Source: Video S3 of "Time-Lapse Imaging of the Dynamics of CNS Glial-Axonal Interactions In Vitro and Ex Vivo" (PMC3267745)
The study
The authors film how mouse oligodendrocyte-lineage cells interact with axons, in dissociated embryonic spinal cord cultures and in explanted spinal cord, using GFP placed either in the cytoplasm or in the membrane of the glia.

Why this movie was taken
It follows glial membrane in a living culture. The culture comes from spinal cord of shiverer mouse embryos (Mbp mutants that do not make compact CNS myelin). Mouse neurospheres carrying farnesylated GFP, which labels cell membranes, were added on day 19 in vitro; they can give rise to oligodendrocytes and astrocytes. Only the added cells carry GFP; neurites have no label of their own, so their position is presumed. Single greyscale panel, widefield time-lapse (Nikon TE2000), on day 29. The caption gives 24 h at 4 min intervals; the file has 141 frames, so it may be only part of that recording. No clock or scale bar is visible in the frames supplied.

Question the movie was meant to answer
How does the GFP-labelled membrane of the added cells change in shape and position over time in relation to presumed neurites?

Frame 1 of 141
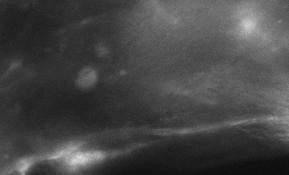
Neurosphere-derived glia, ten days after being added to this spinal cord culture, have already settled in and spread membrane through it. Their farnesylated GFP carries a lipid anchor that holds it mainly at the inner face of the plasma membrane, so it reports thin processes and sheets that a cytoplasmic label would show poorly. The host neurons and glia are unlabelled. In other work, oligodendrocyte processes extend and retract as they sample axons, then some stabilise, spread along an axon and wrap it. MBP is needed to compact that wrap, and shiverer host cells lack it; the donor cells probably supply it, but GFP cannot show compaction.

One strongly labelled mass, probably one or more cell bodies with overlapping membrane, gives rise to long processes. These join or run beside an extended, gently curved strand that frays into fine, roughly parallel strands at its far end. Such alignment suggests glia following a neurite bundle, though astrocyte processes could look similar. A smooth, rounded body stands apart without clear processes, perhaps a rounded or dying cell or a membrane swelling. The diffuse glow elsewhere is probably labelled membrane above or below focus. The movie can now test whether these membranes stay put, slide along their presumed tracks or remodel.

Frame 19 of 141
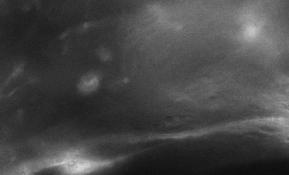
Over roughly 70 minutes, if frames are 4 minutes apart, the donor-derived glia keep their overall layout while the membrane along the presumed neurite bundle is gradually reshaped. That interval is uncertain: if these 141 frames span the captioned 24 hours they are about 10 minutes apart, so the durations given here and in later notes are minimum values. Much of the culture shifts together, probably stage or tissue drift, so that shared motion is not migration. The far end of the strand hardly joins the shift, however, and its membrane there becomes broader and more diffuse. The bundle may be bending or its membrane spreading. The lower process linking the large mass to the strand also thins and dims toward its tip, through retraction or by leaving focus.

The rounded body keeps its size and gains a brighter internal ridge, so it is less smooth than I first described. This probably reflects folded or internalised membrane, and the body still sends out no clear process. Fine processes on the far side of it sharpen as the large mass blurs, so a focus change may explain part of this. No new wrapping or axon contact is evident.

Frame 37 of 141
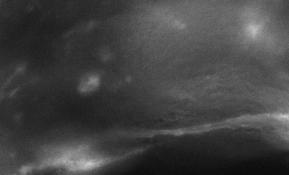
The donor-derived glial membrane and its presumed neurite bundle shift sideways together over roughly 70 more minutes, while the rounded body holds its place. The main strand moves gradually toward that body and keeps its gentle curve, so stage drift alone does not explain it. Tension in the bundle, or slow contraction of the surrounding cell layer, probably carries the attached membrane along. Within the strand, label gathers into narrower, more distinct lines and brightens at the far end, while the fan of membrane beneath that end becomes smoother and more diffuse. This fits membrane redistributing along the tract, though a focus change could contribute.

The lower process persists and ends more distinctly near the strand, so its earlier thinning now looks less like sustained retraction. The large mass loses its sharp internal streaks and its brightest part lies closer to this process, which may reflect remodelling or altered depth. The rounded body becomes more angular without extending a process.

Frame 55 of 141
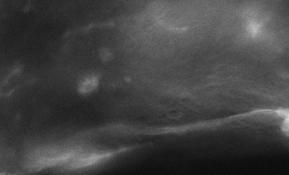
Labelled membrane at the far end of the presumed neurite bundle condenses into a compact, strongly labelled mass over roughly 70 minutes. A bright focus forms first where the strand meets the fan. The fan beneath it then draws in, and by the end a rounded lobe with a sharp border sits there. The glial cell may be retracting a sheet into its body, or a soma may be moving along the tract into view; the mass is cut off by the field edge, so I can't tell which. Membrane spreading, which I suggested earlier for this end, has therefore not been sustained.

Beside the lobe, the strand tightens into one thin, arched line, as if the condensing cell pulls on it, though a focus shift may add sharpness. Toward the large mass, the strand instead broadens into a faint band. That mass loses its bright spot and becomes streaked lengthwise, suggesting membrane redistributed along its process. The isolated rounded body still extends nothing.

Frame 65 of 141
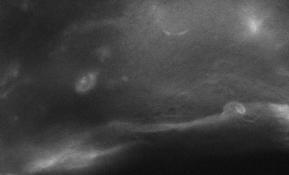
A rounded membrane compartment emerges on the presumed neurite bundle, abruptly compared with the slow remodelling so far. The strand first loosens from its tight line into a broader band. A small ring then appears within it, and about 8 minutes later it has become a larger dome bulging from the strand, slightly nearer the end mass, with a bright inner ring. Because farnesylated GFP marks membrane, the nested outlines suggest a swelling or bleb enclosing a vacuole, or a small cell body rounding up or travelling along the tract. The speed favours local swelling or fast transport over wrapping, and nothing here demonstrates myelin.

The end mass also loses its rounded lobe and becomes a diffuse, streaked fan, so the condensation I described earlier was at least partly reversible. Released tension may link this to the loosened strand. The isolated body now shows a clearer rim and internal structures but still no process; a focus shift may contribute to that sharpening.

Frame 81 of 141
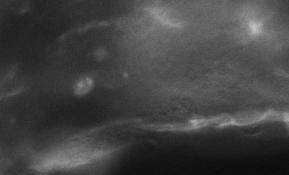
The donor-derived membrane on the presumed neurite bundle repeatedly collapses and swells again over roughly an hour, often changing form within 4 minutes, while the isolated body changes little. The domed compartment first shrinks into a small intense knot, reopens as a loop about 12 minutes after the dome was seen, and fades. A new faint lobe on a bright base then appears about one compartment width nearer the large mass, and over about 30 minutes the bright base shifts back toward the end mass by a similar distance. Behind it a lens-shaped outline swells into a broad peak and flattens. By the end, membrane lies along the strand as irregular bright folds extending toward the large mass.

This argues against a stable vacuole, but leaves room for short back-and-forth transport. During the first half hour the end mass loses over 40% of its label while label on the nearby strand nearly doubles, so some membrane, or a mobile soma, may have moved inward; depth changes could mimic this. Pressure-driven blebs or an actin-rich ruffling sheet would also fit. In related shiverer cultures, membrane blebs of GFP-labelled astrocyte-like cells moved over neurites while changing shape and size (PMC4024314).

The end fan recondenses into a smaller, dimmer remnant, and a brighter strand later reconnects it to this region. The redistribution shows active membrane along the presumed tract, but no demonstrated wrapping.

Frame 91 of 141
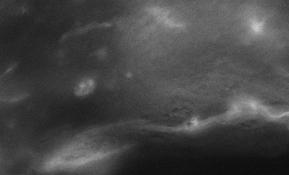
Donor-derived membrane on the presumed neurite bundle gathers into one broad mound over roughly 40 minutes. The irregular folds first rise into a low peak, which widens around a dimmer interior. By about 20 minutes that interior has filled, and the mound then keeps its place while growing taller. This slower, sustained build-up contrasts with the earlier shapes that came and went. A glial sheet bunching up, perhaps by actomyosin contraction, or a soma lodging there would fit. The mound's final softness may mean it has risen out of focus. Between it and the field edge, the membrane narrows to a thin, kinked line. Yet label there stays about level while the mound's more than doubles, so draining of that stretch can't account for the gain; membrane probably also enters from another depth or from beyond the view.

Nearer the large mass, a small ring with an unlabelled centre forms, briefly sends up a short bleb-like projection, then becomes less regular without moving along the strand. It could be a vacuole or membrane curling around an unlabelled structure, but it doesn't establish axon wrapping. The isolated body still extends no process.

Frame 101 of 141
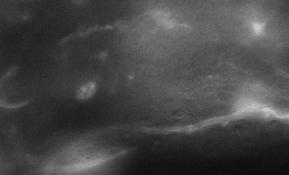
Donor-derived membrane in the mound on the presumed neurite bundle bunches up in two pulses and then partly spreads again over roughly 40 minutes. The mound first splits into two peaks, then packs into a bright compact mass at about 16 minutes, softens, and packs again at about 32 minutes, when it holds the most label. Within the next 8 minutes a faint veil rises above a bright band along the strand. Such fast pulses are unlikely to be newly made GFP; folding and overlap can sharpen them, though the gain in total label suggests membrane also arrives or comes into focus. The mound keeps its place but not its form, so the build-up I called sustained looks more like a recurring ruffling site. No stable rounded outline appears, which weakens the lodged-soma idea; the veil could be a thin sheet or membrane above focus.

Nearer the large mass, the small ring shrinks and is gone within about 20 minutes, leaving a smoother strand. A collapsing bleb or vacuole fits better than a lasting wrap. Toward the field edge, the thin, kinked membrane thickens and straightens by the end. It begins to gain label while the mound is still growing, so outflow from the mound is not enough to explain it, and label may be entering from the field edge.

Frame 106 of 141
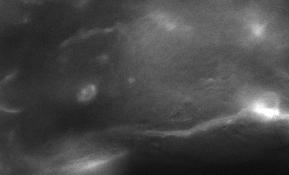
Donor-derived membrane at the recurring ruffling site condenses again over roughly 20 minutes, this time into its most intense mass since the mound formed. It gathers on the side of the mound nearer the field edge: a small bright focus there grows slowly at first, then expands sharply in the last 8 minutes, while the veil persists on the opposite flank. A lobe first bulges below the strand. Four minutes later a larger rounded dome with a distinct rim stands on the other side, above the bright base.

The rest of the strand stays about as sharp, so a whole-field focus change cannot explain this. Folding within view cannot explain it alone either: label here and toward the field edge nearly doubles, while the strand toward the large mass loses too little to supply it. Labelled membrane probably arrives from beyond the field edge or from another depth. A glial soma moving along or rolling around the bundle into view would fit, so I dismissed the soma idea too readily when no rounded outline was visible; an incoming sheet with a swelling bleb remains possible. The dome appears only at the end, so its stability is untested. The switch of sides may hint at movement around the bundle, but it does not show wrapping.

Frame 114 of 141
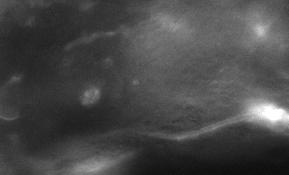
Donor-derived membrane at the ruffling site collapses from a rimmed dome into a dense oval mass over roughly 32 minutes. The dome keeps its dim interior and curved rim for about 12 minutes while membrane brightens on the flank nearer the large mass. Its interior then fills with bright streaks, and the whole structure flattens along the presumed bundle. A bleb or folded sheet collapsing and packing into overlapping layers would fit; so would a glial soma turning or settling against the bundle, since a dim, nucleus-like interior can be hidden by membrane above it. Allowing for the shared drift, the mass stays in place, so this isn't clear migration along the tract.

Between the two masses, the strand narrows, straightens and develops a sharper bend, probably under tension from the compacting membrane. Near the oval mass its two edges become distinct around a dimmer centre. That could be membrane flanking an unlabelled neurite, but two parallel processes would look the same, so ensheathment remains unproven.

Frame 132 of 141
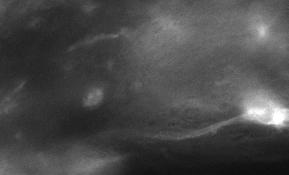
Donor-derived membrane at the ruffling site spreads again and then separates into two dense parts over roughly 70 minutes, so its earlier packing was reversible. Within about 12 minutes, a veil rises from the oval mass on the side facing the isolated body. Unlike the earlier short-lived folds, it lasts, becoming a broad, sharper-edged lobe by about 48 minutes. Two intense foci with a dimmer gap then emerge beneath it, the stronger nearer the field edge. A folded sheet opening above its base would fit, as would a soma whose nucleus excludes label; division cannot be inferred.

Along the presumed neurite bundle, the sharp bend relaxes, suggesting reduced tension. Small irregular projections appear on the strand's outer side after about 36 minutes, probably local ruffles or blebs. Its paired edges merge into one uneven band, further weakening the case for a stable sheath. The large mass dims and its tip recedes, through retraction or loss of focus.

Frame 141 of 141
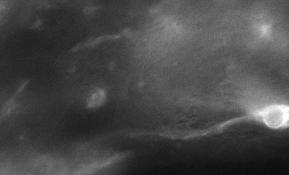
Donor-derived membrane at the ruffling site resolves into a sharply rimmed, rounded compartment over roughly 36 minutes. A dim interior outlined by membrane appears within 4 minutes, widens and becomes nearly circular by about 12 minutes, and then persists to the end. It also shifts toward the field edge by roughly a quarter to a third of its own diameter more than the shared drift. This steadiness favours a glial soma, with the label-poor interior probably its nucleus, which may have turned or settled into focus. A large vacuole or membrane bubble remains possible, since related cultures form rounded membrane blebs (PMC4024314). The dimmer gap I described last time now looks like this compartment, so the two dense parts were probably membrane on either side of one body.

The lobe above it thins into a broad, faint fan, while the bright wedge joining the strand shrinks toward the compartment. The glia may be flattening one sheet and drawing membrane in from another, or the whole cell may be edging along the tract. The strand stays connected and arches more tightly near the body, perhaps under tension. The recording therefore ends with mobile membrane along a presumed neurite tract, but no demonstrated stable wrap.

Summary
Donor glia carry farnesylated GFP, so the label follows their membranes along presumed neurites. In other work, oligodendrocyte processes sample axons before some stabilise and wrap (PMC7523326). If frames are 4 minutes apart, this file covers about 9.3 hours; if it spans the captioned 24 hours, every time here is about 2.5 times longer. At the start, a large membrane mass and its processes lie along an extended strand, probably following a neurite bundle. Over the first 2.4 hours the strand bends slowly while its membrane redistributes. By 3.6 hours the membrane at its far end has condensed beside a tight, arched line, and it soon spreads again. From about 4.1 hours, rounded compartments, folds and mounds rise and collapse on the strand, often within 4 to 12 minutes, as label at the far end falls. A broad mound stands there at 6 hours, a rimmed dome at 7 hours and a packed oval mass at 7.5 hours. Label here and toward the field edge meanwhile rises several-fold, so membrane probably enters from beyond the view or from another depth. After spreading again, this membrane ends as a sharply rimmed, rounded compartment, probably a glial soma, still joined to the strand. The large mass dims, while the isolated body extends no clear process.

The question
The movie answers this partly. Donor-derived membrane stays associated with one presumed neurite tract but repeatedly gathers, bulges, folds and spreads along it over minutes to hours. Comparing frames 1 and 55 shows condensation at the far end; frames 91, 106 and 141 show a mound, a dome and a rounded, soma-like compartment. Parts of the strand are meanwhile thinned, broadened or bent. Shared drift and focus changes limit how precisely displacement can be judged. Because neurites and host glia are unlabelled and donor cell type is unknown, the movie cannot show which membrane touches an axon, and no stable or compact wrap is demonstrated.

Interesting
First, the soma-like compartment in frame 141 may belong to the cell whose membrane condensed at the field edge in frame 55. Between frames 61 and 72 label at that end falls by more than half while the neighbouring strand gains a similar amount; later the label grows far beyond that total, and the final compartment edges back toward the field edge. The glia could be shuttling or rolling along the tract, although a membrane bubble, large vacuole or focus change remains possible. I am moderately confident it is a soma, but not that it migrated. A nuclear label, z-stacks and a wider field would test this.

Second, short-lived rings and domes, including the small ring in frame 91, could be pressure-driven blebs, vacuoles or actin ruffles. Related cultures show blebs in astrocyte-like cells as well as oligodendrocytes (PMC4024314), so blebbing does not identify the cell. In zebrafish, oligodendrocytes also ensheathed the same axon repeatedly and lost 80–90% of those ensheathments (PMC10198724), so repeated attempts need not leave a sheath. My confidence in any one mechanism is low. An actin reporter, a fluid-phase dye and acute myosin II or Arp2/3 inhibition could separate them.

Third, the strand bends or straightens as neighbouring membrane compacts and relaxes, so glial contraction may pull on the bundle. This is tentative because the tissue also drifts. Labelling neurites, tracking reference beads and severing the strand by laser to measure recoil would test it.

